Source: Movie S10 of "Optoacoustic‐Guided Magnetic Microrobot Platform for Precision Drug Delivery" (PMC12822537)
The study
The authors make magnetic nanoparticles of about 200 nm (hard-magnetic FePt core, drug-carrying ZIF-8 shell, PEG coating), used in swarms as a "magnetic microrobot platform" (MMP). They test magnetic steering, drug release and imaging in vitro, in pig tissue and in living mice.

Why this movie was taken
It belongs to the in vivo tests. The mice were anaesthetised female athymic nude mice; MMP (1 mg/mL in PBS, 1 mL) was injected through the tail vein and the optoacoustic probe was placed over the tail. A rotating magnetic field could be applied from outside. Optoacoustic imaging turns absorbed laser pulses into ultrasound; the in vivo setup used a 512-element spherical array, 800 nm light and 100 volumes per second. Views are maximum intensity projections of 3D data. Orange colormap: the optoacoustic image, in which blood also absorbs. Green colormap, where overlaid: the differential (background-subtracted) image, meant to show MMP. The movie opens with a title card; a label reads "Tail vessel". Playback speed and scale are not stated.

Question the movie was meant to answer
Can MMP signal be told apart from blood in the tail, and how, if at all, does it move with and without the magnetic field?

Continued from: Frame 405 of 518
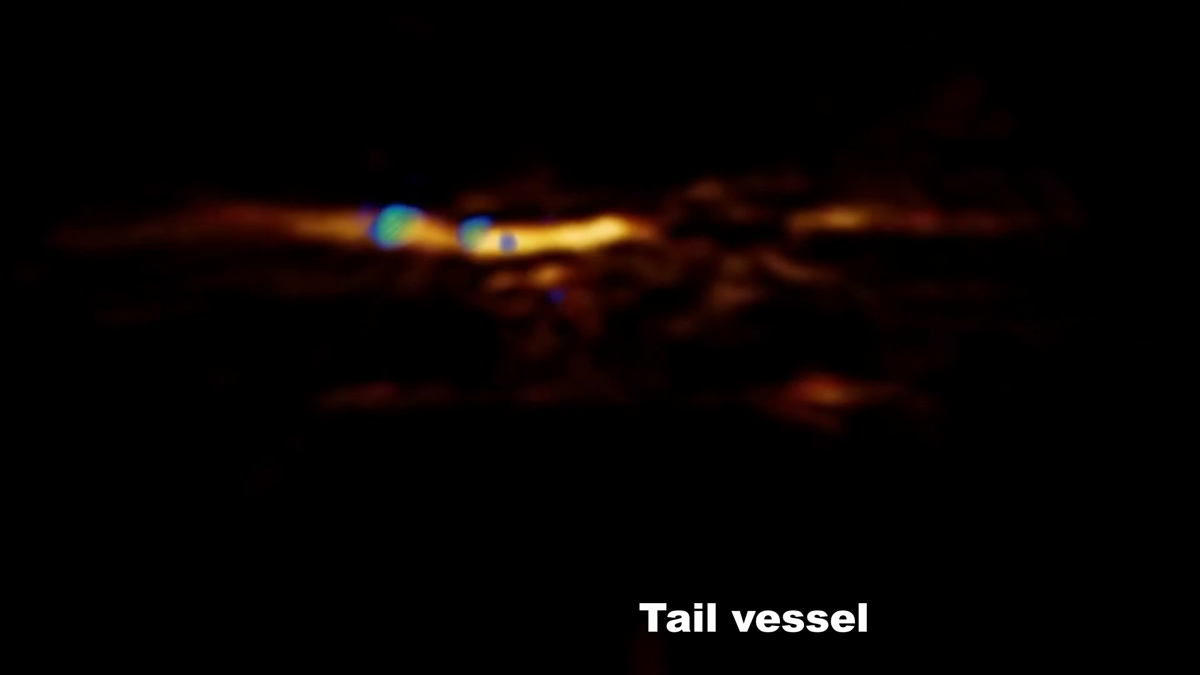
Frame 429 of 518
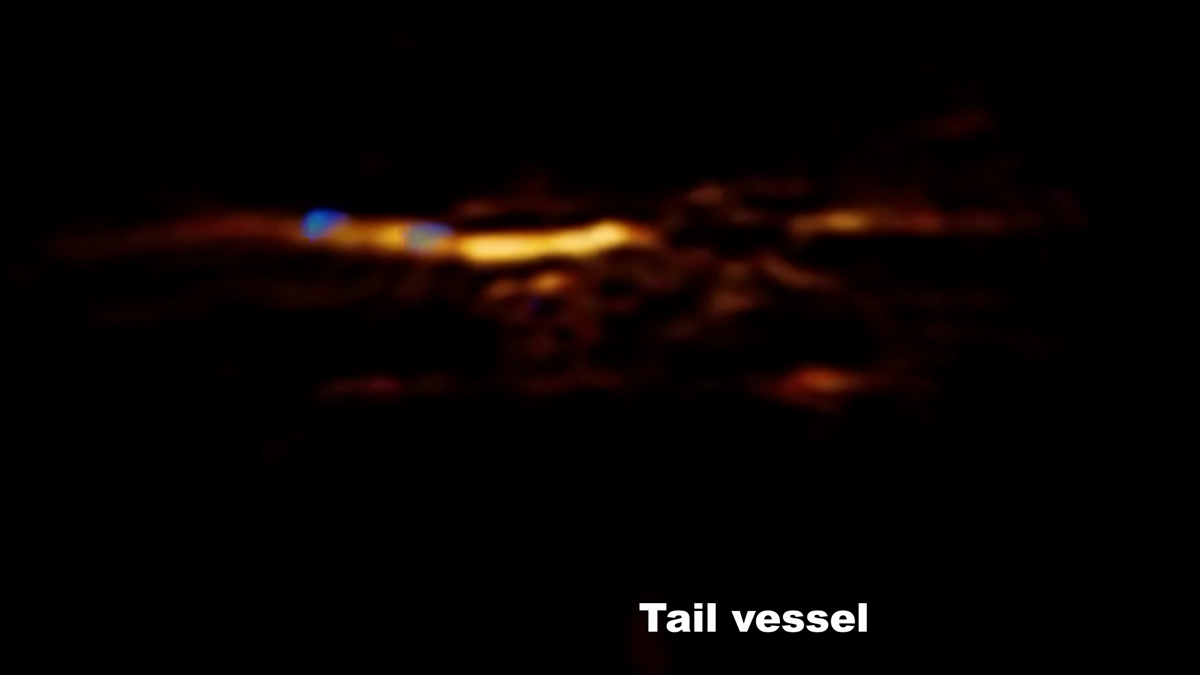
At least two MMP clusters continue the reversed journey along the main vessel, and the leader pulls away from its follower. The leader covers nearly half as much distance again, so their gap widens while the vessel's blood landmarks hold nearly still. That makes it harder to read these two as lobes of one source or as a magnetically locked pair. Their larger and smaller advances coincide, however, which suggests a shared driver with unequal response, perhaps from cluster size or distance from the wall; uneven playback could also synchronise the steps.

The follower strengthens and elongates on leaving the brightest blood-filled stretch, as the leader did, supporting masking by strong blood signal. The leader meanwhile shrinks and fades along the dimmer vessel, and the follower finally fades too. Weaker detection or dispersing particles could explain this, so it need not mean loss from the blood. A rotating field remains a plausible driver, but reversed flow, with different speeds across the lumen, is not excluded.

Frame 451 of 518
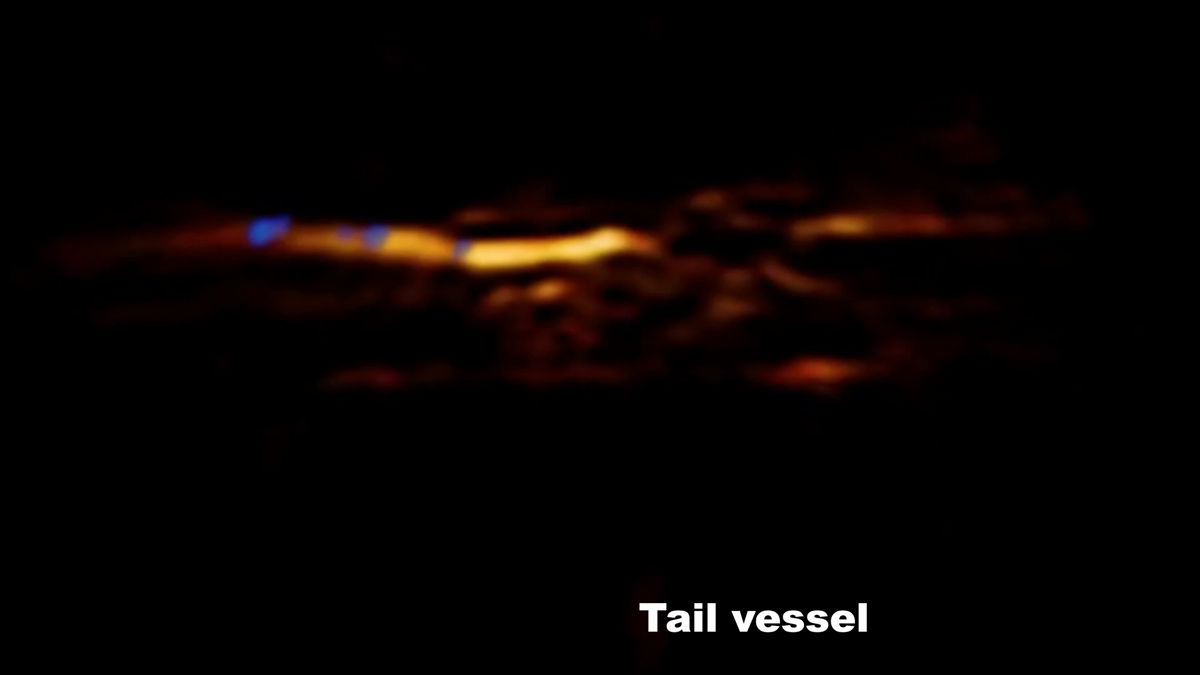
A train of at least three MMP clusters is now moving back along the main vessel. The first two keep a nearly constant gap, while a third emerges at the near edge of the brightest blood-filled stretch and covers about half their distance, hardly moving at first. The gap that was widening has stopped growing, so I would now credit the earlier speed difference less to fixed cluster size and more to changing depth in the lumen or wall contact.

The leader and follower both slow toward the end, which again suggests a shared drive, field or reversed flow, unless playback is uneven. The follower fades almost completely and recovers while the leader only weakens. The leader stays distinct well into the dimmer vessel, so its earlier fading was not lasting dispersal. A small satellite just ahead of the follower may be a lobe or particles shed from it.

The faint spot beside the vessel is seen only briefly, but when it returns it has shifted the same way as the train. Slow travel in a neighbouring vessel, or an echo of the train, fits this better than leaked particles. Blood landmarks hold steady, and the field state is still not shown.

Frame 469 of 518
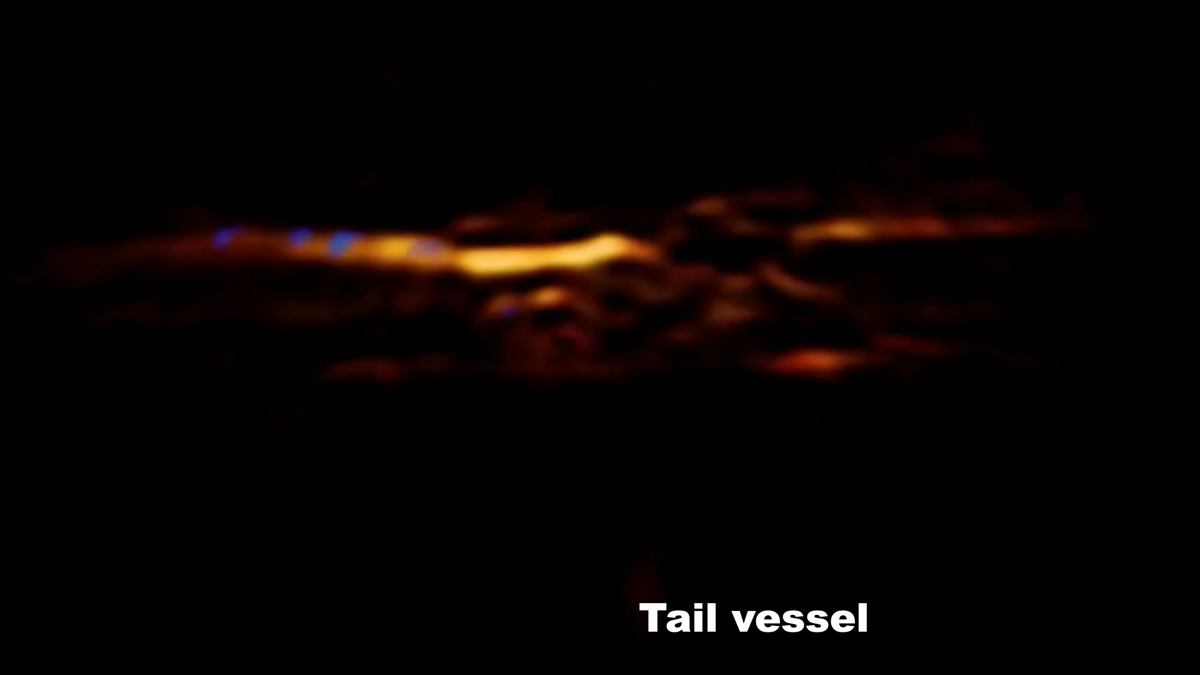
The MMP train keeps creeping back along the main vessel, and its members now travel at more similar paces. The third cluster, which lagged earlier, holds its distance behind the follower, while the leader gains only slightly. This weakens the idea that the third responded less to the drive; it had probably been held back by wall contact or slower near-wall flow. One field-driven or flow-driven motion acting on all of them remains the simplest explanation.

The follower's small satellite fades, then recovers and keeps an almost fixed lead. That lead matches the spacing of satellites around clusters on the outward journey, and it lies on the same side in space although travel is now opposite. A reconstruction lobe explains this better than a separate cluster or shed particles. The leader dims in the poorly detected stretch, and the third ends faint and drawn out, which may be dispersal or blood masking.

The spot beside the vessel returns and drifts slowly in the train's direction, so it is still poor evidence for leakage. Field state and blood direction remain unshown.

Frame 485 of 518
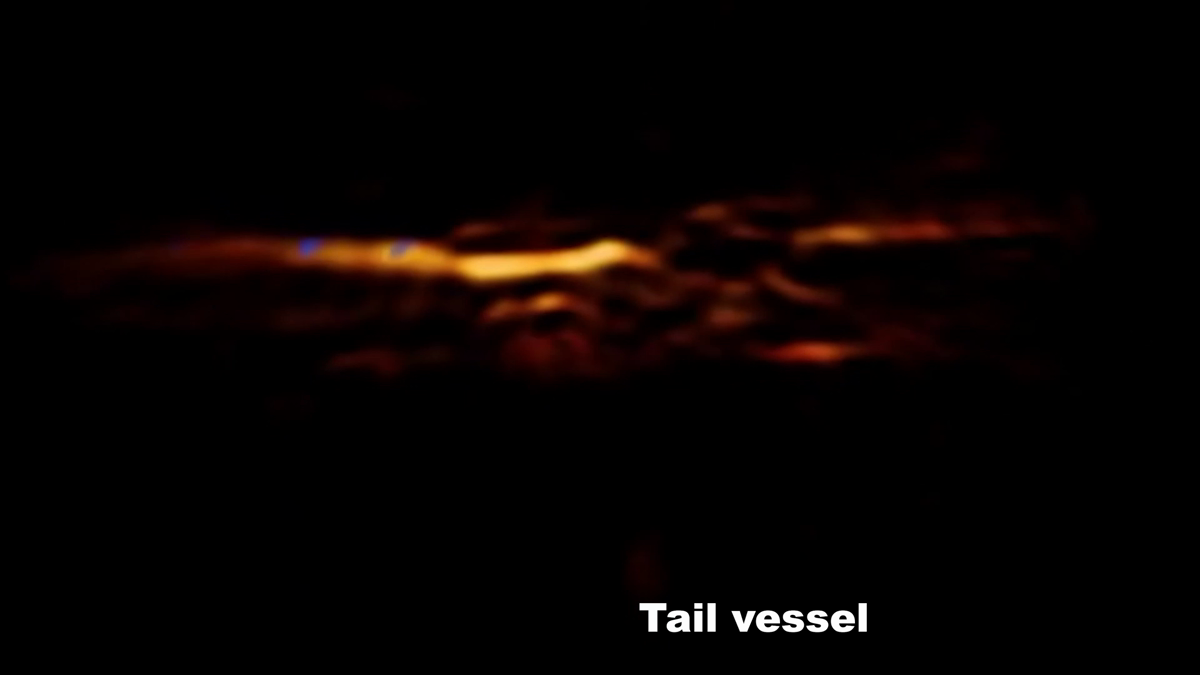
The MMP train is still travelling back along the main vessel, but its far members are being lost from detection. The leader moves on into the dimmest stretch, strengthens and then almost vanishes, while the follower continues at a slightly slower pace. The third cluster becomes almost undetectable for part of the interval, then returns farther along at nearly the same distance behind the follower as before. It ends clearer and more compact, so its earlier drawn-out look was not lasting dispersal, and its long-run pace matches the follower's. Any pause there cannot be separated from weak signal.

All the clusters dim together partway through and recover unevenly, which points to a change in detection or subtraction rather than particles leaving. The satellite briefly outshines the follower, keeps nearly the same lead and then fades while the follower persists. The steady lead suits a lobe, although a lobe brighter than its source is unusual and leaves a small separate cluster possible.

The spot beside the vessel disappears, leaving no sign of leaked particles accumulating there. Blood landmarks hold steady, and a field or reversed flow could still be the driver.

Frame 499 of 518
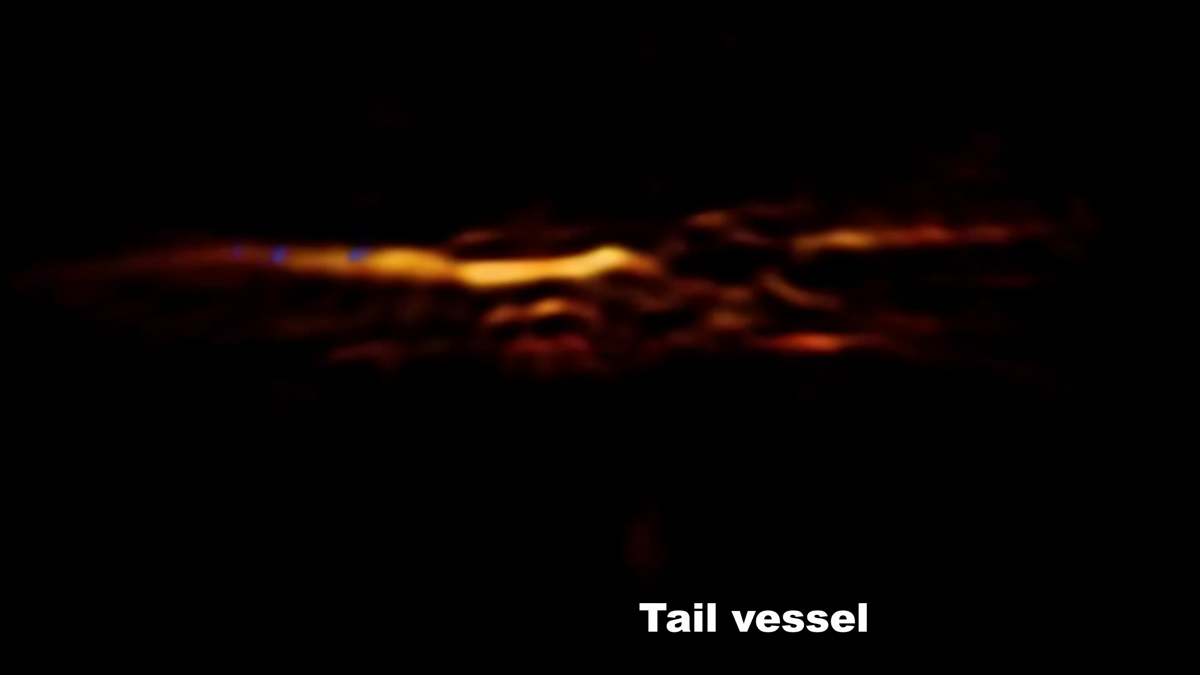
The MMP train continues its reversed journey along the main vessel, and the third cluster now closes on the follower by covering nearly half as much distance again. Its slow start at the edge of the bright stretch was therefore temporary, as expected if a cluster catches on the wall or changes depth in the lumen, rather than a fixed weaker response to the drive.

The leader brightens again in the dimmest stretch, drawn out into two lobes, then fades and is lost. Its recovery shows that the earlier near-disappearance was mostly lost detection, although stretching particles could add to the final fade.

A satellite reappears ahead of the follower and keeps an almost constant lead, the same spacing as before its fade. That is best read as a reconstruction lobe, though a magnetically coupled cluster could also hold its distance. The remaining signals dim together at the end, which suggests changed detection or subtraction more than simultaneous dispersal. Blood landmarks stay steady; field-driven motion and reversed flow remain unresolved.

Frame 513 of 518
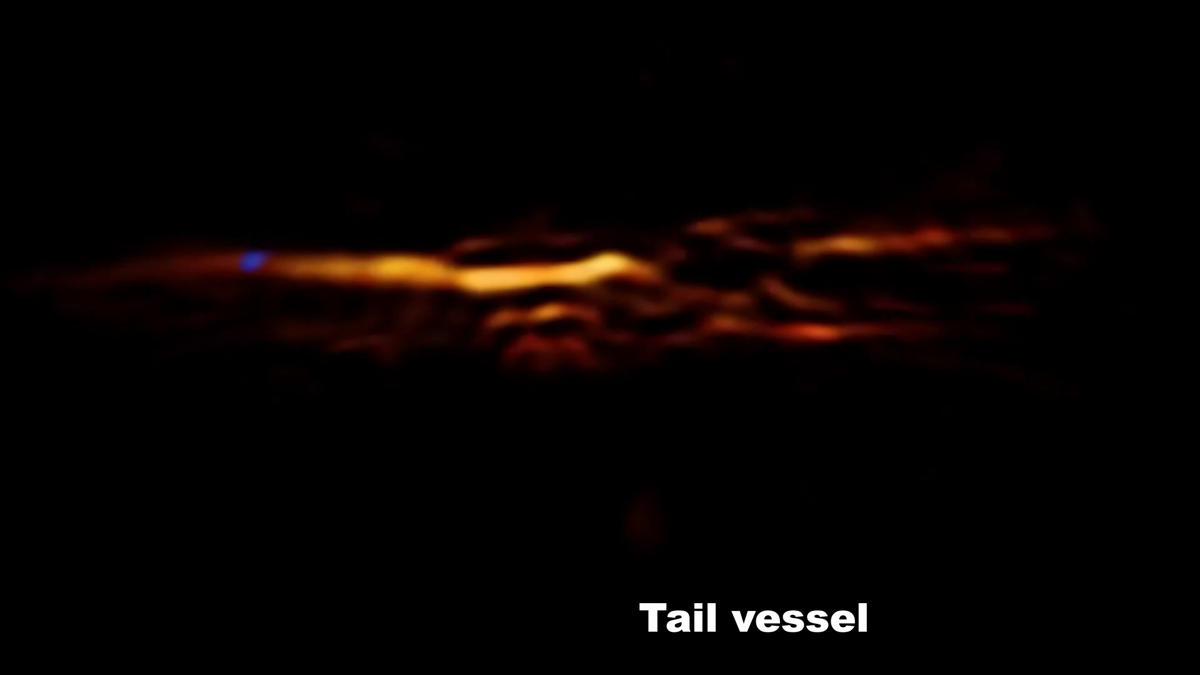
The MMP train is still moving back along the main vessel, but by the end only the follower can be detected. The third cluster keeps gaining on it at first, then vanishes as both signals collapse. The follower creeps on while faint and recovers strongly a little farther along. The shared collapse again points to changed detection or subtraction, but only the follower recovers, so the third cluster may also have dispersed or changed depth. The two were too far apart for a merger to be likely.

The follower's satellite disappears as the follower strengthens. A simple lobe should brighten with its source, which leaves room for a small separate cluster, but the spot's fixed spacing until now argues more strongly for a lobe whose visibility depends on where the source lies and on the display threshold.

Blood landmarks stay steady. Across the movie, MMP signal can be told from blood by its movement, and it travels both ways along one vessel at similar speeds. Rolling under a rotating field could produce the return, and so could reversed flow; neither blood direction nor field state is shown.

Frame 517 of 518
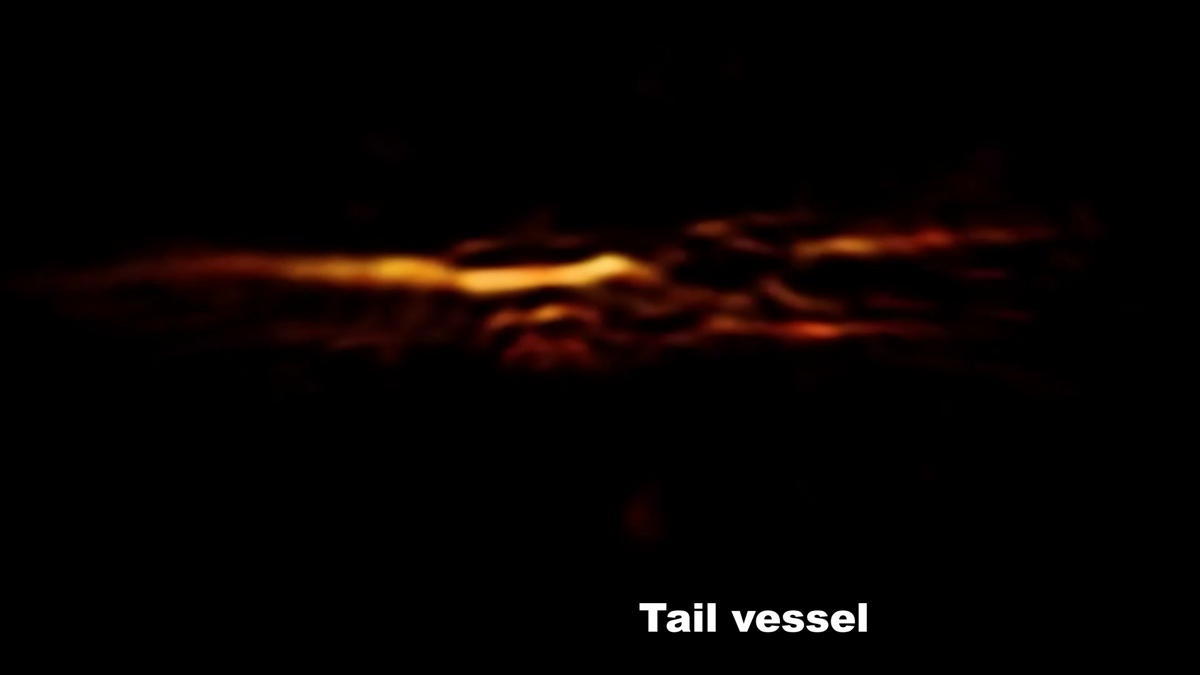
The last detectable MMP cluster disappears from the overlay, leaving only the tail's steady blood signal. The follower was strong a moment earlier, yet it is gone in a single image update without first moving on, spreading or leaving a trace beside the vessel. Clusters had been creeping along this stretch and repeatedly fading and recovering, so such an abrupt loss is more likely a drop below the display threshold, or the end of the overlaid data, than real clearance or dispersal. The movie ends too soon to show whether it returns.

The blood column looks the same where the cluster had been, so any remaining MMP cannot be told from haemoglobin here without subtraction and movement. That also means the absence of signal cannot be read as absence of particles. This interval adds nothing on the driver: a rotating field and reversed flow both stay possible.

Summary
The system is a tail vessel of an anaesthetised mouse. Haemoglobin gives a steady optoacoustic signal, and injected MMP probably shows as moving spots in the subtracted overlay; only the stronger spots approach the display described. Single particles are too small to resolve, so the spots are probably clusters. Playback speed is unstated, so frame numbers serve as times; the file holds each image for two to four frames, about 131 distinct images in all.

After the title card, blood outlines the vessel by frame 127. From then to about frame 300, clusters travel one way, toward and through the brightest stretch, mostly at a shared and fairly steady pace. Both main groups slow near its far end and fade. The overlay is almost empty from about 321 to 330, then strong signals appear together at 333 and run the opposite way. By about 441 this is a train of at least three clusters, with changing gaps and shared dimming. The last signal vanishes at 516, probably through lost detection. Blood landmarks hold nearly still along the vessel, so the turning view cannot explain the opposite travel. No cluster is followed through the turn, and the two legs could come from different moments of recording.

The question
The movie answers partly. MMP can probably be told from blood by subtraction and sustained movement: separate spots travel along a steady blood column (frames 187 to 301 and 333 to 513). Brightness alone does not separate them, and the overlay's fading means that absence of signal is not absence of particles. The blood image changes smoothly with the turning view, as an averaged background would, so it cannot report flow.

Clusters move both ways at similar speeds: one direction until about frame 300, then the opposite from 333, convincing by 405. The title promises downstream and upstream behaviour, but no frame shows blood direction or whether the field is on. The movie therefore shows travel in both directions, without establishing which leg is upstream or that the field causes it.

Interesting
1. Clusters slow at particular places. Both outward groups nearly stall at the far end of the bright stretch, and on the return the third cluster hardly moves at first, then gains on the follower by 499. A branch, wall contact or a change of depth could explain this. I am fairly confident of the slowing, less of the cause. Intravital fluorescence with labelled endothelium and MMP could test it.

2. The return could reflect blood flow. It is about as fast as the outward leg. If every image were one consecutive volume at 100 per second, the whole sequence would last only about 1.3 s. Magnetic rollers several micrometres wide reach about 0.6 mm/s on flat glass [PMC8020797], and a comparable array views about 10 mm [PMC13087747], so rolling would probably be too slow for such long runs. The volume timing and scale are guesses. A 1 mL injection could also disturb tail venous flow. Doppler ultrasound or non-magnetic tracer particles, with field on and off and smaller volumes, would separate flow from magnetic drive.

3. MMP signals are large enough to detect as spots, suggesting clustering in blood despite PEG. Movie S4 of the study shows MMP gathered into chains and discs in a Helmholtz coil system, so field attraction could contribute, as could protein binding or red-cell contact. Many satellites sit at one fixed spacing on either side of a strong spot, so they are probably reconstruction lobes and should not be counted. I am fairly confident of clustering, not its cause. Sizing particles in whole blood and plasma, with and without the field, would help.

